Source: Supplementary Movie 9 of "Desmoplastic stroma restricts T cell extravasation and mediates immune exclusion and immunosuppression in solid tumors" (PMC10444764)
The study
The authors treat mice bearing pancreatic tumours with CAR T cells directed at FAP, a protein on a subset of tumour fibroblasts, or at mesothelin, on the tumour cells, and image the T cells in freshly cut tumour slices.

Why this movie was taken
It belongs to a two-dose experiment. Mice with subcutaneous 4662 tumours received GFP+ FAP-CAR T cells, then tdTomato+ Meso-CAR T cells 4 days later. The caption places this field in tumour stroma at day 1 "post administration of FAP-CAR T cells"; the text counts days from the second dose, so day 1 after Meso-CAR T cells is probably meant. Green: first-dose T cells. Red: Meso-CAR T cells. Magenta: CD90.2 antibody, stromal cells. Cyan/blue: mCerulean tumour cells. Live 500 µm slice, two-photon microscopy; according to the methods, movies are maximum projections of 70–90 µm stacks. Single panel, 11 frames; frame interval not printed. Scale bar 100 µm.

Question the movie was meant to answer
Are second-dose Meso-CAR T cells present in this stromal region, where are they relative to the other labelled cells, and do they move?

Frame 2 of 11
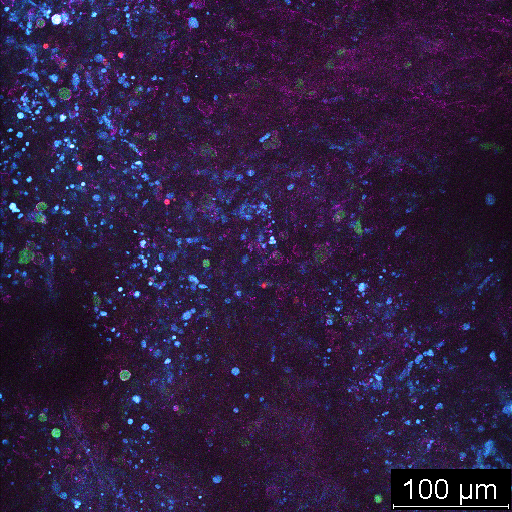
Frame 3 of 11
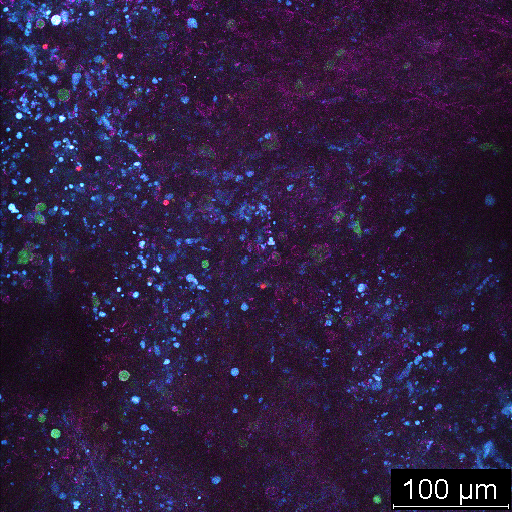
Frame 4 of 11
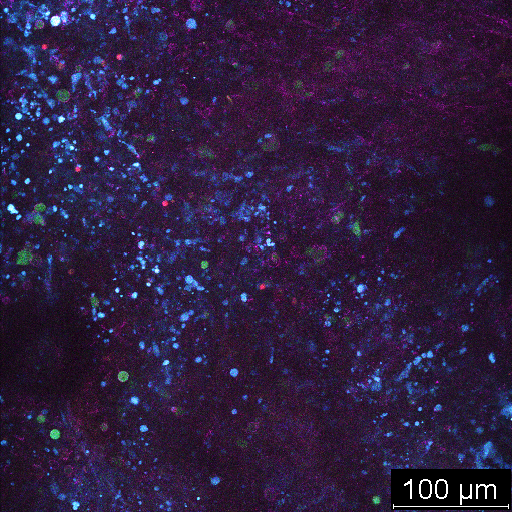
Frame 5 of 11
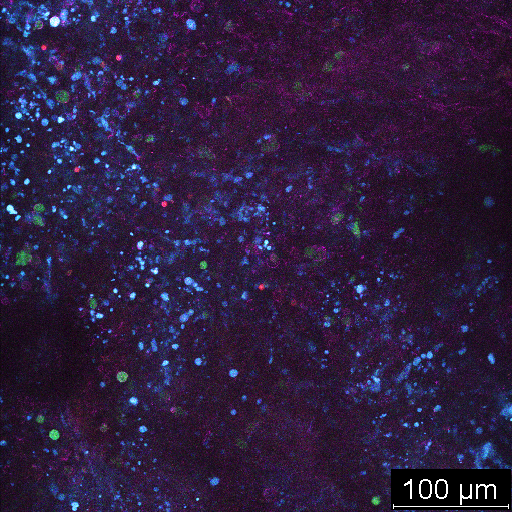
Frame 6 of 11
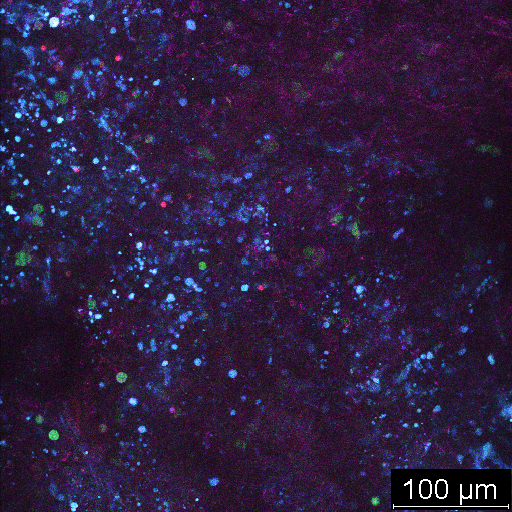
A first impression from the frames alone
Motility is restricted to a subset of mCerulean-bearing bodies in a field where both CAR T populations are still. Seen: several mCerulean bodies take steps of about 4-12 µm and change shape while their neighbours, the five bright tdTomato+ cells and the GFP+ cells move only with the slice. Established: macrophages and dendritic cells can take up tumour fluorophore and remain motile. Inference: part of the tumour label may mark phagocytes, so proximity of T cells to mCerulean would not mean proximity to tumour cells. The tissue also appears permissive for some crawling, which makes dead tissue a weaker explanation for T-cell arrest.

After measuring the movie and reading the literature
A few tumour-labelled bodies crawl; most stay still
In a live slice of a treated mouse pancreatic tumour, 5 of 152 trackable objects carrying the tumour-cell dye moved steadily while 13 tracked CAR T cells stayed put, but with so few T cells this does not show that only the dye-labelled objects can move, and what those objects are was not tested.

Two tests the finding needs could not be run: no movie carries a myeloid marker, and neither z-stacks nor frame interval are available. A third came out against it. The first reader said motility is restricted to some mCerulean bodies. I count 5 movers among 152 cyan tracks and none among 13 tracked T cells, which is no detectable difference (p=1.0).

What is seen is narrower. After removing a smooth drift common to all channels, most cyan bodies are still. Five tracks meet a strict test of progressive motion, against a mean of 0.65 and a maximum of 4 when frame order is shuffled 40 times. About three convince by eye. The best stays still for six frames, stretches, moves 9 µm and rounds up; it has no tracked neighbour for comparison. Another moves 17 µm while its five neighbours move 0.6-2.3 µm, although a merger could explain part of it. The first reader's main example, beside the mid-field red cell, does travel about 25 µm, but it is not followed before frame 3, flickers and fails the strict test. Bright Meso-CAR T cells shift 0.5-1.9 µm and GFP+ cells 0.6-4.0 µm.

Movie 10 contains two convincing movers, one turning and elongating, but its strict count, 4 of 215, is within shuffled range. MigR control Movie 1 has one cyan body that shifts about 8 µm; Meso Movie 2 has none of 49. Pooled two-dose fields do not differ from controls (9/367 versus 2/149, p=0.74), so there is no treatment claim.

Identity is inference. Colour matches still mCerulean bodies, not GFP cells. Phagocytes carrying tumour label are my leading explanation at about 0.4; motile tumour cells and passively moved fragments remain open. The nearest paper I opened, PMC9384993, shows that tumour fluorescent proteins appear in tumour macrophages and dendritic cells, without CAR T cells, motion or mCerulean. Supplementary Fig. 11 weakens the debris argument at day 1: mesothelin+ cells are still about 72% of live cells in every arm.

The source paper plots motility only for T cells and counts all mCerulean as tumour (Figs 3, 7; Supplementary Fig. 11). Nothing I read mentions moving mCerulean bodies. The useful remainder is modest: a few tumour-labelled bodies in these slices behave like motile cells, so the slice is not wholly dead and the label deserves a myeloid control. It does not explain why the T cells are still.

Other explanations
1) Motile or detached mCerulean+ tumour cells, about 0.27. For: label fills the body, D is 8-9 µm, many tumour cells remain at day 1. Against: small size and free crawling not obvious in Movies 5-6 (by eye, not measured).
2) Passive shift of debris or apoptotic bodies by perfusion, tissue relaxation or unlabelled cells, about 0.17. For: many round 6 µm bodies, perfused slice, a dark hole at left. Against: A's five neighbours are still and D and Movie 10 body a change shape; D has no tracked neighbour to compare.
3) Depth substitution, merging and linking errors for all movers, about 0.11; much likelier for B's early steps and C. For: B flickers; loose counts barely exceed shuffled. Against: strict count exceeds all 40 shuffles in Movie 9.
4) Autofluorescent leukocytes in the CFP channel, about 0.05. For: such signal exists in macrophages (abstract only). Against: as bright as mCerulean, same colour ratio.
GFP+ T cells: excluded for A-D by colour.

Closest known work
PMC9384993 (opened, passages): tumour-expressed fluorescent proteins are found by flow cytometry in tumour macrophages and DCs, in a protein-dependent pattern. Same: tumour label is not exclusive to tumour cells. Differs: B16 melanoma, no CAR T cells, no motility, mCerulean not among the six proteins. What is left as new: only the motion of a few mCerulean bodies in CAR T-treated PDAC slices; uptake itself is not shown here.
Abstracts only, not opened: PMC11447165 (cDC2 take up most tumour antigen, lung); PMC11179100 (CD8 and myeloid behaviour in live ovarian tumour slices); PMC8093439 (macrophage autofluorescence by two-photon); PMC4600956 and PMC10928223 (T cell motility in tumour slices). No report of crawling tumour-labelled bodies beside still CAR T cells was found in nine searches of open-access titles/abstracts.

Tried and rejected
'Restricted to mCerulean bodies': not supported, 5/152 versus 0/13, p=1.0. Treatment effect: rejected, 9/367 versus 2/149, p=0.74. Loose mover count: rejected as evidence (19 versus 11.4 shuffled in Movie 9; 16 versus 19.1 in Movie 10). My earlier statement that Movies 1 and 2 bodies are still: corrected, one Movie 1 body shifts. 'Neighbours still' for D: withdrawn, no neighbour track. 'Profound tumour loss' as support at day 1: weakened by Supp. Fig. 11. F tracks, many single 10-12 µm steps, Movie 1 tracks (321,119) and (494,217), and first step of Movie 10 'b upper': linker errors or wrong structures. Drift and repeated frames: excluded.

